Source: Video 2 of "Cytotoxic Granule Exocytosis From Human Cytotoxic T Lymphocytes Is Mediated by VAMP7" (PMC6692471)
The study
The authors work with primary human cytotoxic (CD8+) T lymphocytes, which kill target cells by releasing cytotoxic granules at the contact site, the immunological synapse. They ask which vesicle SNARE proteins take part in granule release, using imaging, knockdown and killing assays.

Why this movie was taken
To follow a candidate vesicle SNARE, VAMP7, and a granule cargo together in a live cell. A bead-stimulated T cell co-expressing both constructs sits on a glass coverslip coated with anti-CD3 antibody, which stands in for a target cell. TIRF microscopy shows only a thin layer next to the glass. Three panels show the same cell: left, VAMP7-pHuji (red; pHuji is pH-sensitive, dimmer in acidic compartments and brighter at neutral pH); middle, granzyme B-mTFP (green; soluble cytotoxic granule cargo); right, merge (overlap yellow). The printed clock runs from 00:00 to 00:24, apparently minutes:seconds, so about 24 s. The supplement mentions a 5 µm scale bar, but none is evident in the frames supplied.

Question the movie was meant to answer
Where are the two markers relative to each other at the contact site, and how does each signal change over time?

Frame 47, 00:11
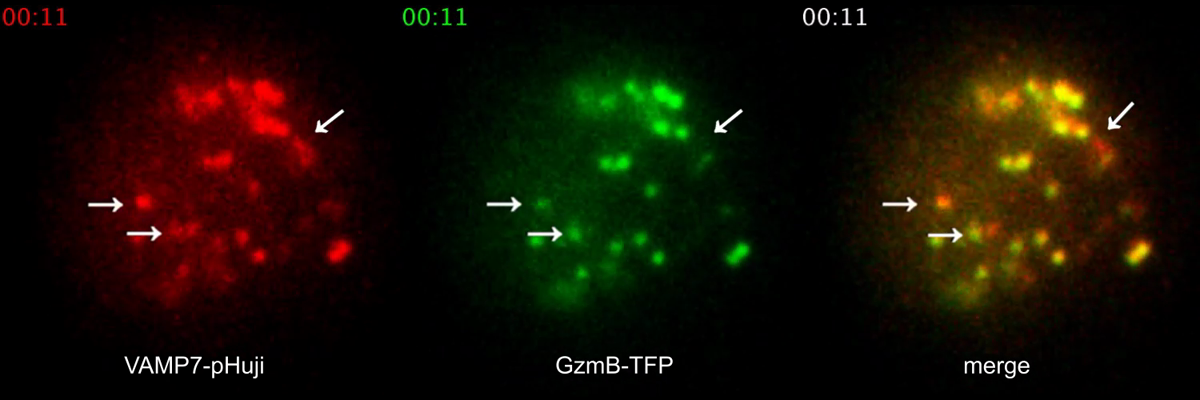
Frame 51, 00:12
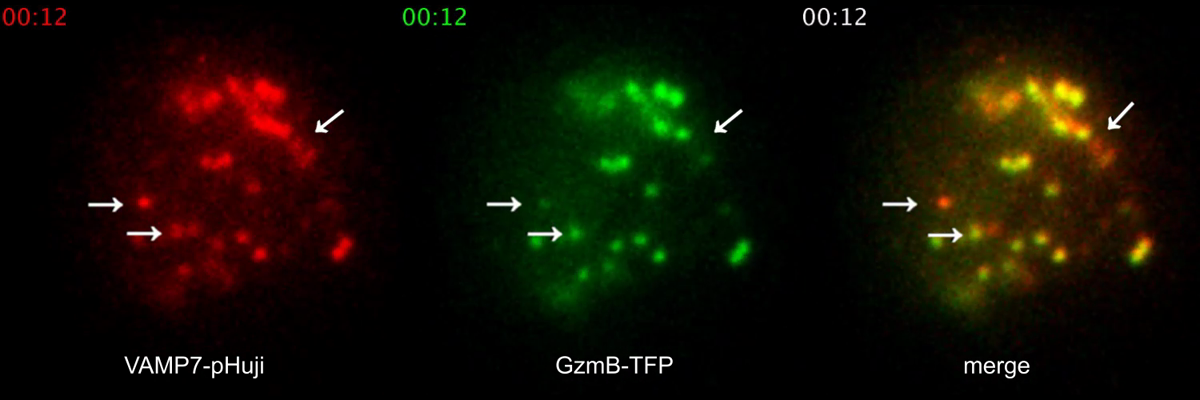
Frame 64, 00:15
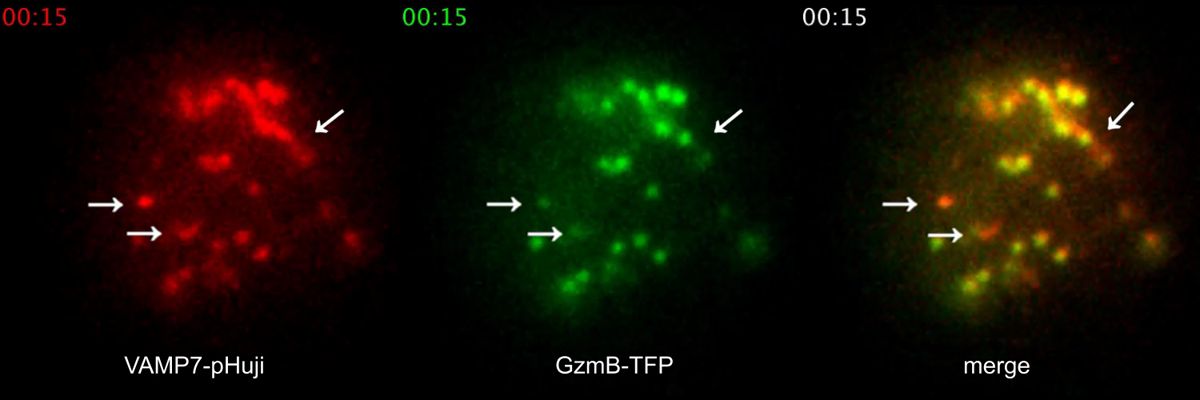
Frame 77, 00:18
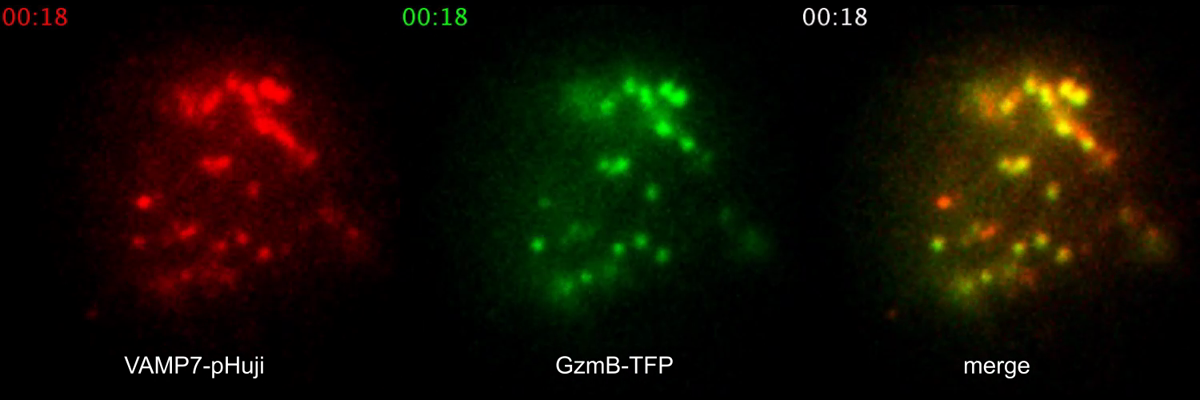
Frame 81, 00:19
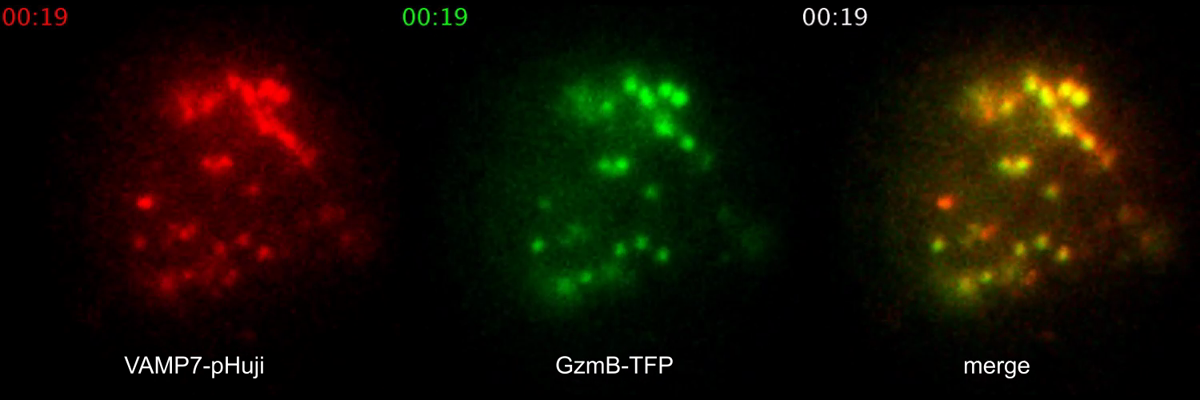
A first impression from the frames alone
After an abrupt cargo loss, VAMP7 stays compact and bright for about 13 s over a small residue of granzyme B. The frames show granzyme B falling sharply at 00:11 with a VAMP7 cloud, while a compact VAMP7 spot of about its earlier brightness stays to the end; a small granzyme B spot is clearer after 00:23. At the arc's outer end and at the lone granule, the VAMP7 spot disappears with the cargo. pHuji brightness depends on pH, so a persistent spot suggests a lumen that stays near neutral. Inference: partial release through a pore that narrowed or resealed without quick re-acidification, or VAMP7 held as a membrane cluster. This would be a different fusion outcome in the same cell seconds apart. The main competing reading is an overlapping VAMP7 compartment that never fused, since the spot was equally bright before.

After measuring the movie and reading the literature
Granule's SNARE patch stays after its cargo leaves
In one granule of one killer cell, the VAMP7 label stayed as a tight bright spot for at least 13 seconds after the granzyme left, as the paper's own figure begins to show, and most of the apparent leftover granzyme is probably red fluorescence leaking into the green channel.

The causal tests (acid, quencher, dye, super-resolution, single-colour controls) cannot be run on this movie, so what follows separates what is seen from what is inferred. The clean case is one granule: 1 of 6 flash events, or 1 of 3 that can be read cleanly, in one cell.

Cytotoxic T cells kill by fusing granules with the membrane facing the target. Soluble granzyme should leave, while membrane proteins such as VAMP7 spread or stay. The first reader saw a granule lose granzyme while its VAMP7 spot stayed compact for 13 s over a small granzyme residue.

The persistence is seen. Granzyme falls from 112 to 19 in two frames, while integrated VAMP7 signal is 94% of before and no wider. A red cloud fills much of the footprint for one frame. Clean events at f26 and f82 lose most of their spot. The f9 and f33 events are crowded, and at f52 a second red body was already present.

The residue is probably mostly not granzyme. True granules have a fixed displacement between the panels. The target's falls from (1.7,-2.8) px to about (0,-0.6) late on, while control granule a keeps its own. One camera with a triple-band filter makes red leakage into the green frame likely. Against this, the displacement is intermediate at f48-75, and cloud slopes vary from 0.04 to 0.19 at the later flashes, so some granzyme may remain early. The late brightening is at least partly focus or contact change.

An overlapping unfused vesicle is less likely: both colours move together before release, and the surviving spot is within about 1 px of the old position, though an axially stacked one is not excluded. I favour release of most or all soluble cargo with VAMP7 confined at the site (about 65%). An open patch and a resealed neutral granule are indistinguishable here. The cloud looks too fast for membrane protein (estimated scale), so soluble label is an inference.

The paper already says the VAMP7 signal persisted after fusion; Figure 4A appears to show this granule and Figure 4C a spike and return. The Fig. S2 image was not available to me, only its legend. The nearest other opened paper reports membrane protein held in puncta after full lysosome release in fibroblasts; neurons show persistent clusters. Two lytic-granule papers closest by title could not be opened. What remains is a longer follow-up of one spot, differing outcomes in one cell and a bleed-through caution. None of the three other movies opened can test it.

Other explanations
1. Unfused VAMP7 compartment overlapping the granule: about 15%. For: equal brightness before and after; a possible centroid shift up to 1 px; a resolvable red neighbour does exist at the lower-arrow event. Against: co-movement and near-concentric position; it would have to be stacked axially.
2. Kiss-and-run or partial release with resealing and no quick re-acidification: about 17%. For: compact spot of unchanged width; intermediate colour displacement at f48-75 allows a little retained granzyme. Against: the late residue is best explained by bleed-through; no dimming over 13 s. Complete emptying followed by resealing overlaps with my main reading and is untested.
3. New granule arriving: about 3%; red is continuous across f46-48.
4. Display, bleaching, splicing or drift as the cause of persistence: not supported. Clipping and focus do affect brightness after f93.

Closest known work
PMC6692471 (opened, source): apparently the same event and persistence, followed about 1-2 s, read as VAMP7 left in the plasma membrane.
Nearest other paper opened: PMC439782 (passages): fibroblast lysosomes by TIRF; CD63-GFP stays in puncta at the site even after complete lumenal release, and partial release also occurs. Same outcome; differs in cell type, marker and ionophore trigger.
PMC4217495 (opened, passages): neuronal receptors stay clustered more than 4 s in 7-10% of fusions, attributed to kiss-and-run.
PMC4546685 and PMC7273742 (opened, passages): T-cell granule fusion by TIRF; the passages returned do not describe persistent membrane spots.
PMC3257049 (two modes of lytic granule fusion in NK cells) and PMC3407469 (modified full fusion in CD8+ T cells): cited titles only, could not be opened; by title they may leave nothing new.
Left as new, at most: 13 s follow-up of one VAMP7 spot in a human T cell, differing outcomes in one cell, and the bleed-through caution.

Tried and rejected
Duplicate or spliced frames; two laterally separate vesicles at the target; the late residue as mainly real cargo, though a small early remainder is not excluded; late brightening as purely local. Block registration near printed arrows gave false fits on the arrow tips, so those were ignored. The pixel-ratio test in a check ignored displacement and background and scattered from 0.08 to 0.55; the 0.55 at the target uses clipped red. Cloud slopes (0.04-0.27 in flash frames) mix bleed-through with released granzyme and do not settle the bleed-through coefficient. Video 3 granules are too crowded for a control.

